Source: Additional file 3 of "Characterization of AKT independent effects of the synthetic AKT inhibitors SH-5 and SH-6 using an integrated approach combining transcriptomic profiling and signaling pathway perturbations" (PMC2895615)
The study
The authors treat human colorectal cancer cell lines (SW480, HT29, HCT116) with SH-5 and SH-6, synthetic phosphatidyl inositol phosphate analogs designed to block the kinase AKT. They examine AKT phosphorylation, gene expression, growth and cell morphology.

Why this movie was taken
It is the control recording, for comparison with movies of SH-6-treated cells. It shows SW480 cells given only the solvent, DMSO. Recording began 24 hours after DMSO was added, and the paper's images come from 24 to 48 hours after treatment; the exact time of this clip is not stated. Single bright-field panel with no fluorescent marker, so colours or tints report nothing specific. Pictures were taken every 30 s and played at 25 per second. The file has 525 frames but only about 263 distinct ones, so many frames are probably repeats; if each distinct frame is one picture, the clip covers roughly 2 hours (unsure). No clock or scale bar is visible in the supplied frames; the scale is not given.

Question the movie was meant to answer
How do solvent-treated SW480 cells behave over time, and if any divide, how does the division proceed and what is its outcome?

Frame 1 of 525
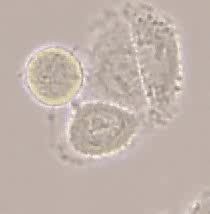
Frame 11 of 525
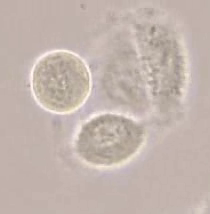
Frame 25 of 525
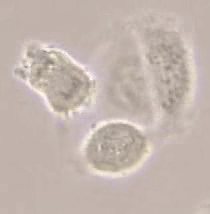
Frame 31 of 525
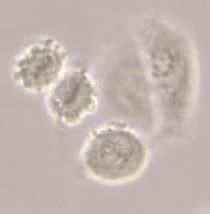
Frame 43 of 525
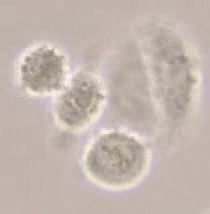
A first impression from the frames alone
An attachment site that may predate division is reused by the daughter that spreads first. Seen: a faint thin margin with dark spots lies between the sphere and the compact cell at frame 1. A dim shadow remains near there at frames 25-45 while focus is high. After the focus step, the inner daughter's lower process ends near the same place (frame 49) and thickens into its anchor (frames 60-75). Established: in other cells, retraction fibres and some integrin adhesions persist through mitosis and guide respreading. Inference: a footprint kept through mitosis and inherited by one daughter could explain the sisters' unequal spreading better than a general adhesion defect. Ownership is uncertain, because the margin could belong to the compact cell, which rounds up during the same period.

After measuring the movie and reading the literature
Daughter's foot grows where a faint trace stood
In one untreated cancer-cell division, one daughter put down its foot roughly where a dark dot and faint line had been seen before division, but the match could be chance (about 1 in 6 to 1 in 9), and the movie cannot show that the trace was an attachment, whose it was, or that it made that daughter flatten first.

The tests that would make this finding strong came out against it or cannot be run. The trace is not seen continuously through mitosis, its match to the later foot is not better than chance, and ownership, adhesion and cause need labels and ablation.

The first reader proposed that an attachment patch made before division is kept and then used by the daughter that flattens first. At frame 1 there is a definite dark spot under the round mitotic cell, a faint line running down from it, and a separate arc of spots around the neighbouring compact cell. The picture drifts about 15 px right and 18-32 px down, so positions must be mapped. The mapped spot then falls in the fork of the inner daughter's foot at frame 49, and the line lies between two strands of that foot at frame 60. That is one division of one testable. When the mapped path is rotated around the daughter, 3-5 of 27 free directions do as well. Two of four spots around the sphere match no process, and the arc maps to empty ground.

The shadow has two episodes. It fades from -26 to -1.7 grey levels by frames 33-34, then a larger one appears by frames 35-37 while focus is still worsening. The second is the new foot seen out of focus. The early fade may be defocus, loss of the fibre, or both; a thin remnant is neither shown nor excluded. The foot keeps lengthening to frame 60, so it is not held at one point.

Ownership is open: the line points radially from the mother, as a retraction fibre would, yet joins the neighbour's arc. The idea that this site made one sister spread first rests on one pair, and the other division is unhelpful: the compact cell had a margin and a tag, but both its daughters stayed round for over 80 minutes. Contact with the flat neighbour is untested.

None of the three SH-6 movies demonstrates reuse. One starts with a round cell; in two, registered, new feet fall partly inside and partly outside the old margin zone, without a chance test.

The source paper prints this division in Figure 6A as a normal control without comment in the passages read; Figures 4 and 5 show fixed cells. Respreading along retraction fibres, and unequal respreading with severed fibres in Ras-V12 cells, are known (PMC7614879). What is left is a single unlabelled candidate case.

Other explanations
(1) Chance or geometry: a new foot simply leaves the daughter's free lower pole (about 35%). For: 3-5 of 27 free rotations do as well; abrupt regrowth at frames 35-37; 2 of 4 sphere spots unmatched. Against: the line's course and the upper-right spot also fit.
(2) The margin was the compact cell's, and the daughter moved onto ground or a remnant that it gave up (about 25%). For: spot, line and arc look like one margin, the arc end pulls in as that cell rounds, strands curve toward its tag. Against: the spot end did not visibly move in; the line is radial to the dividing sphere.
(3) Focus artefact: rejected for the later shadow, which strengthens while focus worsens; NOT rejected for the early fade, since the arc fades alike (-29 to -0.3 by frame 33), though that cell was also retracting.
(4) Contact with the flat neighbour, or height above the dish, decides which sister spreads first: plausible, untested; only the inner sister lies beside the flat pair. This rivals the cause, not the coincidence.

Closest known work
PMC7614879 (opened in passages), Ganguli et al. 2023: retraction fibres tether the mitotic cell and act as a memory of the mother's footprint along which daughters respread; Ras-V12 in MCF10A cells raises the share of cells with severed fibres, and 37% of Ras-V12 divisions respread asymmetrically (area ratio >=2), against 2.5% of controls. Same: bright-field view, unequal respreading, fibre memory. Different: MCF10A, induced oncogene, many divisions, fibres stained. Left as new here: one unlabelled SW480 division with a candidate footprint match, not better than chance. SW480 carries KRAS G12V (established knowledge, not checked here), so unequal respreading would not be surprising. PMC10104879, PMC4949487, PMC4910015, PMC9106588: abstracts only, not opened.

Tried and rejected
Continuous shadow through frames 25-45: rejected, nearly gone at 30-34, regrown at 35-37. Refocusing as cause of regrowth: rejected, focus was worsening. Arc of spots as the foot's site: rejected, maps to empty ground. Better-than-chance placement: not met. Repeated frames: none. Direct registration of frame 1 to 49 was weak (0.37); stepwise tracking of several structures was used, then assumed little changed across the focus jump. Automated foot-tip detection was confounded by the compact cell's tag and not used. Pixel-minimum spot tracking jumped between features late and was not relied on there.

